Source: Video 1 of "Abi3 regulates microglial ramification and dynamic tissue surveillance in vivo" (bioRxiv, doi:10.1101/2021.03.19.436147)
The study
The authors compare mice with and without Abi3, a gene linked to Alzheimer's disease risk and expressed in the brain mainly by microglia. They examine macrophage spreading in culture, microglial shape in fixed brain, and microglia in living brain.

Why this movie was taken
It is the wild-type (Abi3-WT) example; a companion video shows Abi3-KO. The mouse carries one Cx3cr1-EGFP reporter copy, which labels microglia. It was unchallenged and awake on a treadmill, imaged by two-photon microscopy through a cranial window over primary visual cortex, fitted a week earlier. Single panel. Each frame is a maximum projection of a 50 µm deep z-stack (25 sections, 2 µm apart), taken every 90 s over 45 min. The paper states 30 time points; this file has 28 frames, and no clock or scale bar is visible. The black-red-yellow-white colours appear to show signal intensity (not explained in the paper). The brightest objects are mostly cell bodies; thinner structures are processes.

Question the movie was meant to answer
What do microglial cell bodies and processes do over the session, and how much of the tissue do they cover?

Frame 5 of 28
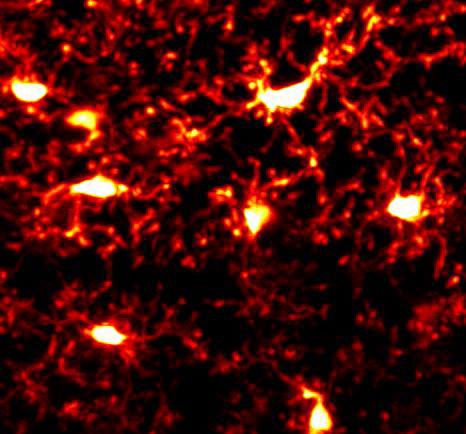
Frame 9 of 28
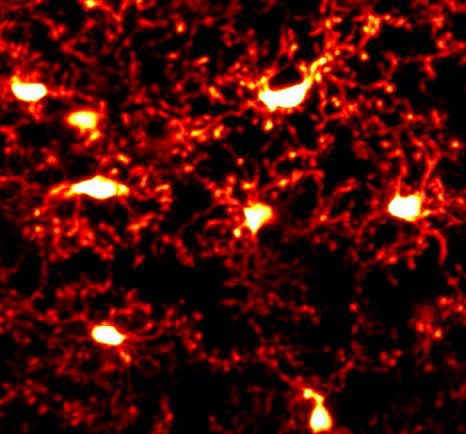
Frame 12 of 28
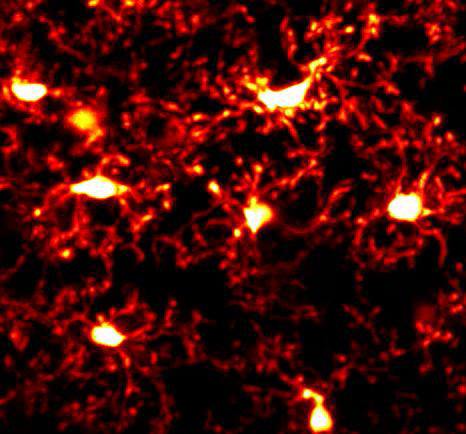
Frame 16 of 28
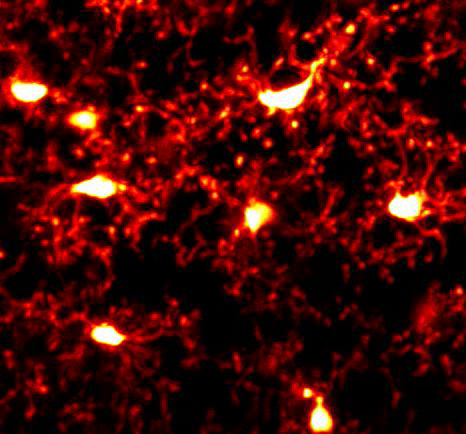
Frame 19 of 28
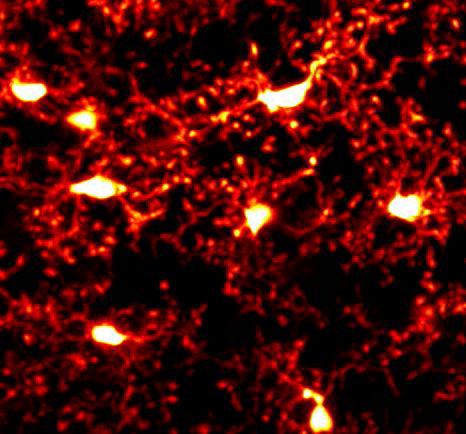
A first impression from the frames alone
The meeting node returns at almost the same spot for nearly 40 min, as if the address is held while the branches change. Seen: a bright bead appears at nearly the same place relative to both cell bodies in frames 3-6, about 14, 19-23 and 26-28, although the branches reaching it change. Two links form from the curved cell (frames 3-5 and about 21-24), and the central cell's arch is its most consistent occupant. Established: cortical microglia revisit synapses, and they also contact neuronal cell bodies. Inference: an unlabelled fixed structure or adhesion site may hold the place, which is more specific than general revisiting. Chance reuse of a gap in the neuropil, or one persistent arch tip crossed by another arbor at a different depth, could look similar.

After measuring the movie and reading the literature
A microglial branch bead that stays put
One bright bead between two microglia stays at nearly the same spot through the recording while its brightness flickers; it most likely marks a lasting branch of one cell, and the movie cannot show whether anything unlabelled holds it there.

Whether something unlabelled holds this bead in place cannot be tested here: that needs z-stacks and a second colour, and the movie is a one-colour projection 50 µm deep. What can be tested is whether the bead is there, how still it is and how rare that is.

It is there. In one wild-type movie, a peak lies within 4 pixels of one point in 28 of 28 frames, and is at least moderately bright in 26. Its scatter is 1.08 pixels, small, but larger than most cell bodies. Drift and repeated frames do not explain it.

It mostly dims and brightens where it is. In frames 8, 9 and 11 a fainter peak remains, though a nearby point would match that in all three frames in 8.5% of tries. So one continuous object is likely, not proven.

It is uncommon but not alone. Of 299 sites that are ever bright, 11 last at least 26 frames and 17 at least 24; the typical site lasts 7. The knockout movie has 16 and 18 of 70. The node was chosen by eye, which flatters it.

The best reading is a lasting point on the central cell's branch. The permanent link to that cell (40) exceeds all 66 other directions tried and the curved cell's link (10). The bead also stays in frames 26-28 after the curved branch has withdrawn. Evidence the other way is real: in frames 3, 7 and 23-25 the curved link is the stronger, the central link nearly fades in 24-25, and bead brightness follows neither link (rho 0.07 and 0.14). Lasting spots lie only weakly on lasting structure in this movie (split-half rho 0.22). Overlap of two arbors at different depths therefore stays a serious rival.

The held-address idea is neither supported nor refuted. The bead outlasts about 95% of bright sites, as that idea predicts, but so would a stable branch. Reported spine contacts average about 1.5 to 4.4 minutes, so an ordinary synapse visit fits poorly.

The paper shows this field in Fig. 3k and subtracts static regions, but does not report beads or meetings. The nearest paper opened, PMC6220592, saw one spine contacted again by a different process. What is left as new is a single flickering node, of modest interest.

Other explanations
(1) Two arbors overlapping at different depths, about 20%. For: 50 µm projection, converging branches, two spots about 10 px apart in some frames. Against: bead stays without the curved branch; brightness unrelated to that branch (rho 0.07, shift p=0.41, low power). Decisive test (z-stacks) cannot be run.
(2) An unlabelled fixed partner or adhesion site holds the tip, about 12%. For: top 4-6% persistence, arch beside a dark round gap. Against: no direct evidence; reported spine contacts are mostly much shorter. Decisive test (second colour) cannot be run.
(3) Chance reuse by unrelated tips, about 5%. Random points reach ≥250 in a median of 0 frames, 99th percentile 17, node 26. But the node was picked by eye, so some selection remains.
(4) Autofluorescent grain, about 3%. Against: CV 0.27 and weak in frame 1.
(5) Drift or repeated frames: not seen; drift ≤0.3 px, frame differences 22-28.

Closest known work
All opened by keyword passages, not in full.
PMC6220592 (nearest): in awake mice the same spine can be contacted again by a different microglial process, contacts about once per hour. Same: different processes at one place. Differs: labelled target; here the bead scarcely leaves.
PMC12993954: hippocampal slices; higher-order processes are more motile and do most surveillance; overlays mark stable regions over 5 min. Same: stable versus motile parts. Differs: slices, no beads.
PMC5015055: slices; spine contacts about 1.5 min; only 4 of 390 contacts were repeat contacts on a spine.
PMC9586953: spine contacts about 4.4 min on average, highly variable.
PMC2970556: visual cortex; a process ending in a stable phagocytic cup beside a moving one, in dark-adapted animals.
PMC12782555: describes somatic purinergic junctions in its introduction, citing Cserép 2020 (not opened).
PMC4717304, PMC13365027: no comparable bead.
Left as new: only this single flickering node near two cells.

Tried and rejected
Withdrawn from my first draft: 'as steady as cell bodies' (a check shows most bodies are steadier); 'a fifth of bright spots are as persistent' (unbiased count is 11-17 of 299); the 12 versus 17 KO-WT comparison at unequal cut-offs; the 0.65 and 0.82 correlations as independent support (split-half 0.22 and 0.57).
No effect found: bead brightness with curved link, central link, or whole-frame focus (rho 0.29, p=0.13). These have low power at 28 frames, with no positive control, so they do not exclude a link.
Not testable: depth, true contact, unlabelled partner, distances in µm (no calibration).

